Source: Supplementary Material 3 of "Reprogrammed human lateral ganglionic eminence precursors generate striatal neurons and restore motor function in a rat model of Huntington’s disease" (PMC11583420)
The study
The authors treat adult human skin fibroblasts with chemically modified mRNA for SOX2 and PAX6 plus a defined medium, aiming to convert them directly into precursors of the lateral ganglionic eminence (the embryonic source of striatal neurons). They then differentiate these cells in culture and also transplant precursors into a rat model of Huntington's disease.

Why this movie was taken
It is part of the functional testing of the cultured cells. Precursors were differentiated for 14 days in a BrainPhys-based striatal medium, then loaded with the calcium dye Cal-520 (green, brighter when intracellular calcium rises). The caption calls the cells neurons and says they were exposed to 25 µM glutamate. Single field, one channel, widefield fluorescence. The methods give 120 s of imaging per recording, but no clock or scale bar is visible, and the frame interval, the moment of glutamate addition relative to the movie and the donor line are not stated. The file holds only about 3 distinct images.

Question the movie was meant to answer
Does Cal-520 fluorescence in these cells change during exposure to glutamate, and if so, in which cells and how?

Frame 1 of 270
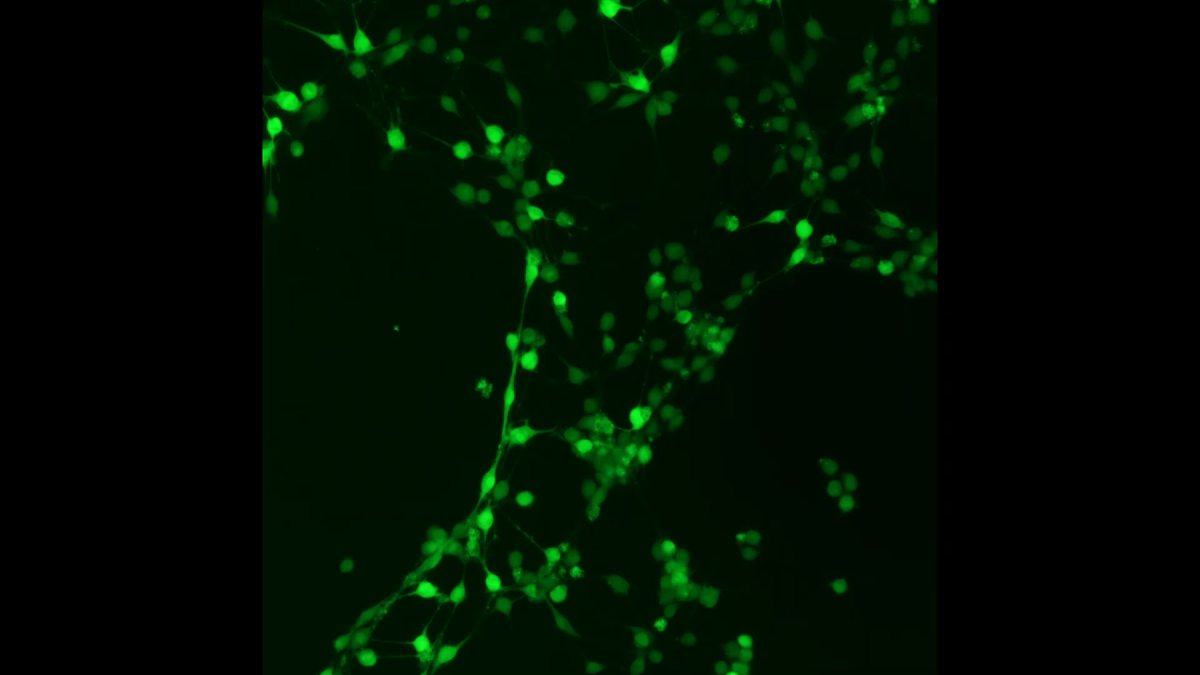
These are human skin fibroblasts pushed toward a striatal precursor fate with SOX2 and PAX6 mRNA, then differentiated for 14 days. The experiment asks whether they handle glutamate as neurons do. Striatal neurons receive glutamate from cortex and thalamus. In such neurons, AMPA and kainate receptors depolarise the membrane, calcium enters through NMDA receptors and voltage-gated channels, and metabotropic receptors can release stored calcium. Pumps and exchangers normally hold cytosolic calcium near 100 nM, so an opening of these routes should raise Cal-520 fluorescence within seconds.

The culture is mixed at this point. Some cells have compact, tapered somata with one or a few thin processes, and several line a long bundle that links cell groups, a neuron-like arrangement. Many others are dimmer. Some of these are round, with no visible process, and may be less mature, but others are tapered with short or very faint processes. Dim dye hides thin neurites, so these cells cannot be called process-poor. Granular, blebbed clusters are probably dying cells or their remains.

The process-bearing cells are often the brightest, but Cal-520 is a single-wavelength dye, so brightness also depends on loading and cell thickness. One frame therefore cannot show that their calcium is higher. Nor is it known whether glutamate has already arrived, so this is a reference state rather than a proven resting baseline. The test is each cell's change against itself.

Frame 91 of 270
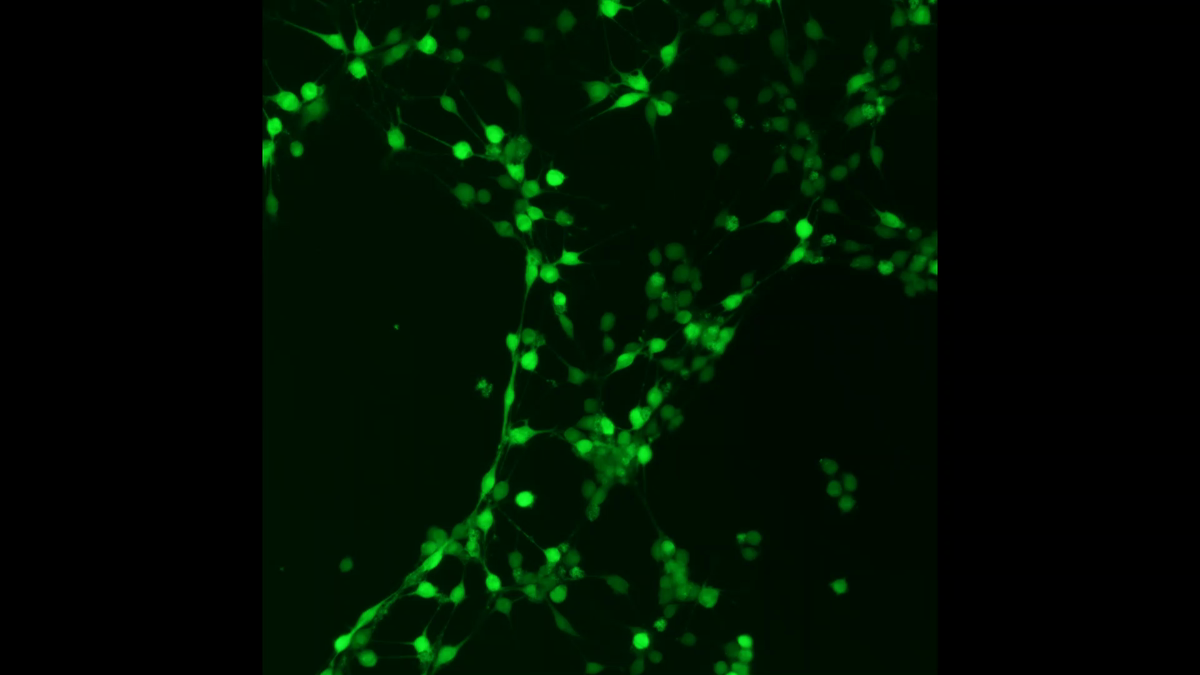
A subset of cells has raised its cytosolic calcium. About two dozen of roughly 200 cells gained at least half their starting fluorescence, typically doubling. They include a cell beside the top of the long bundle, several in the cell chain above it, a string of tapered cells leading toward the central clusters, and spindle cells at the bundle's far end. Neighbouring round cells, the isolated group and the granular debris barely change, which argues against a lamp or focus shift.

The cell beside the bundle now shows several processes, one of them long. The long one was already faintly present, so its dye has brightened and the neurite has not grown. This cell was neuron-shaped all along, at lower calcium.

Glutamate could have opened receptor and voltage-gated calcium routes in these cells, but spontaneous activity is a serious alternative. Cells in striatal slices show slow calcium rises lasting up to about 200 s without added glutamate (PMC3893197). Neighbour-to-neighbour signalling is also possible. Cells that stayed flat may lack enough receptors, or may not yet have been reached or triggered. Most already bright cells changed little, and a few dimmed; only a few sit near the display's ceiling, so saturation does not explain most of them. Activity that began before the first image might. With so few distinct images, onset and synchrony remain unresolved.

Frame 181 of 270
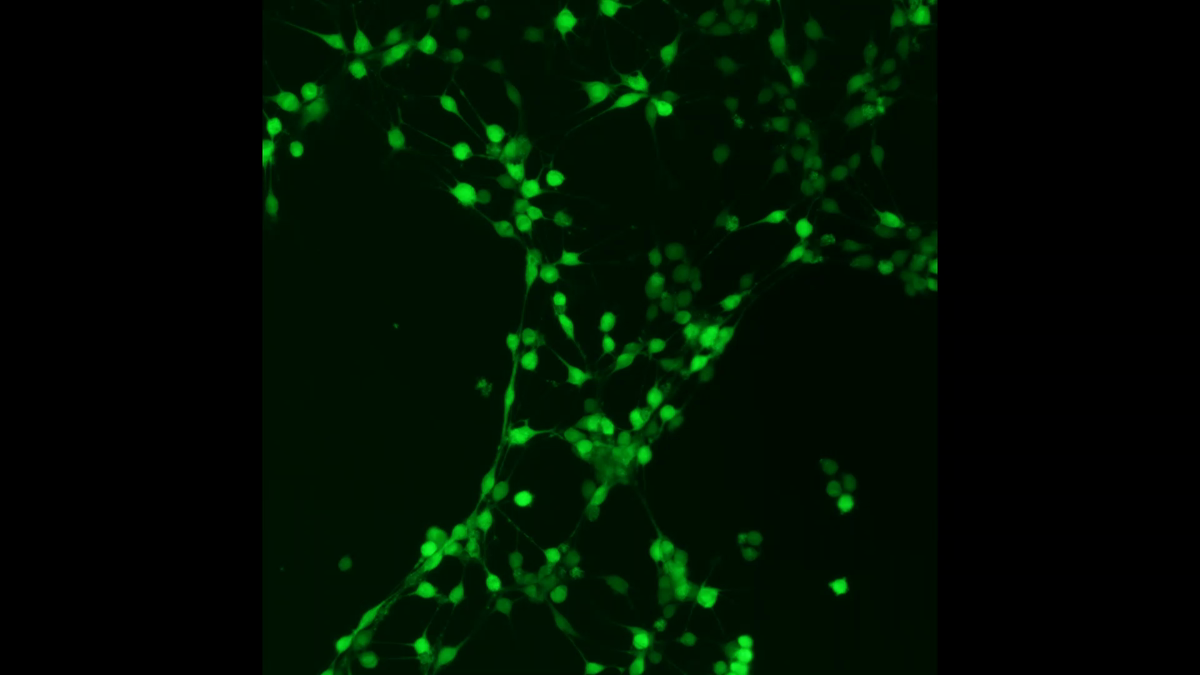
A second set of cells, about as large as the first, has now raised its calcium while nearly all early responders stay above their starting level, so cells are being recruited in a staggered way rather than as one shared spike. Tapered cells between the long bundle and the central cluster, a pair above them, several cells in the upper chains and a knot of rounded cells on the lower bundle go from dim to bright, roughly doubling, and short processes become visible as their dye brightens. Some cells that were flat in the previous image were therefore late, not incapable.

One member of the isolated four-cell group also brightens while its three neighbours stay dim, and a lone cell nearby nearly doubles. With no visible link to the network, neither needs synaptic relay: bath glutamate or spontaneous release from stores would each suffice. Uneven glutamate mixing, receptor number, excitability or independent spontaneous events could all stagger the onset.

Most early responders dim by about 15%, but bright cells that never rose dim by nearly the same amount. The fall therefore need not mean receptor desensitisation; partial calcium recovery shared by bright cells, bleaching or display scaling could contribute. Persistent brightness fits continued entry or slow clearance, but brief oscillations between these images would be missed. Most round cells, and many tapered ones, remain unresponsive.

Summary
These fibroblast-derived cells, differentiated for 14 days, behave as a mixed population. In glutamate-responsive neurons, ionotropic receptors depolarise the membrane and admit cations. Calcium then enters through NMDA receptors and voltage-gated channels, metabotropic receptors can release stores, and pumps restore the resting level. Cal-520 reports the net balance.

At frame 1, some process-bearing cells were already bright and many others were dim, some round and some tapered. By frame 91, about two dozen of roughly 200 cells had raised their calcium, typically doubling their fluorescence, including cells beside the long bundle and along the central chain. By frame 181, about as many more had joined, among them tapered cells near the bundle, cells in the upper chains and two cells lying apart from the network. Nearly all early responders remained above their starting level, most about 15% dimmer than before. The typical cell did not rise at all, so the average increase comes from a minority.

Calcium entry or release therefore outpaced clearance in more and more cells. The frames give order only: the file holds three still images, each repeated for 90 frames, so onset times, rise rates and recovery cannot be measured.

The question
Partly. Cal-520 fluorescence rises strongly in individual cells between frames 1 and 91, and in a second set between frames 91 and 181, together about a quarter of the cells. Responders include tapered, process-bearing cells and some that had looked round while dim. Most other cells change little, and many that were bright at the start dim. Stable dim neighbours make a lamp or focus change an unlikely cause of the rises.

The movie does not show that glutamate caused them, because the time of addition is unknown and no vehicle or receptor-blocker control is shown. The control matters: in a separate study of SOX2/PAX6-reprogrammed human fibroblasts, differentiated toward cortical neurons and imaged with Cal-520, control-donor cells rose by about 34% in 25 µM glutamate, but only about 4% remained after correction for the unstimulated condition (PMC10552551). The movie also cannot establish that every responder is a neuron (those cultures contained some astrocytes), or separate sustained elevation from repeated transients.

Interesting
First, the lone cell and one member of the isolated four-cell group show their main rise only by frame 181. They may sense bath glutamate without synaptic input, or be spontaneously active; fine links could also be invisible. Confidence is low to moderate. Tetrodotoxin would test relay by action potentials, but slow spontaneous rises in striatal slices resist both tetrodotoxin and ionotropic blockers and depend on mGluR5 (PMC3893197). A vehicle recording and an mGluR5 blocker are therefore needed beside AMPA and NMDA blockers.

Second, responders are sparse in the dispersed cells on the side of the network away from the long bundle (about 5 of 42, against roughly a third elsewhere) and absent from the round-cell group above the central clusters. Those sparse regions include tapered cells, so roundness alone does not explain the silence. They may share low receptor expression, immaturity or slow glutamate arrival. Confidence is low to moderate. Adding potassium chloride and then ionomycin would test channels and dye, and staining the same field for neuronal and astrocyte markers and glutamate receptors would test identity.

Third, most early responders remain bright at frame 181, which could mean continued entry, weak calcium clearance, slow spontaneous oscillation or the start of excitotoxic overload, a concern for striatal neurons. Their slight dimming is matched by bright cells that never rose, so it is not evidence of desensitisation. Confidence is low, because three images could miss oscillations. Fast imaging through glutamate washout, with a later viability stain, would distinguish these.

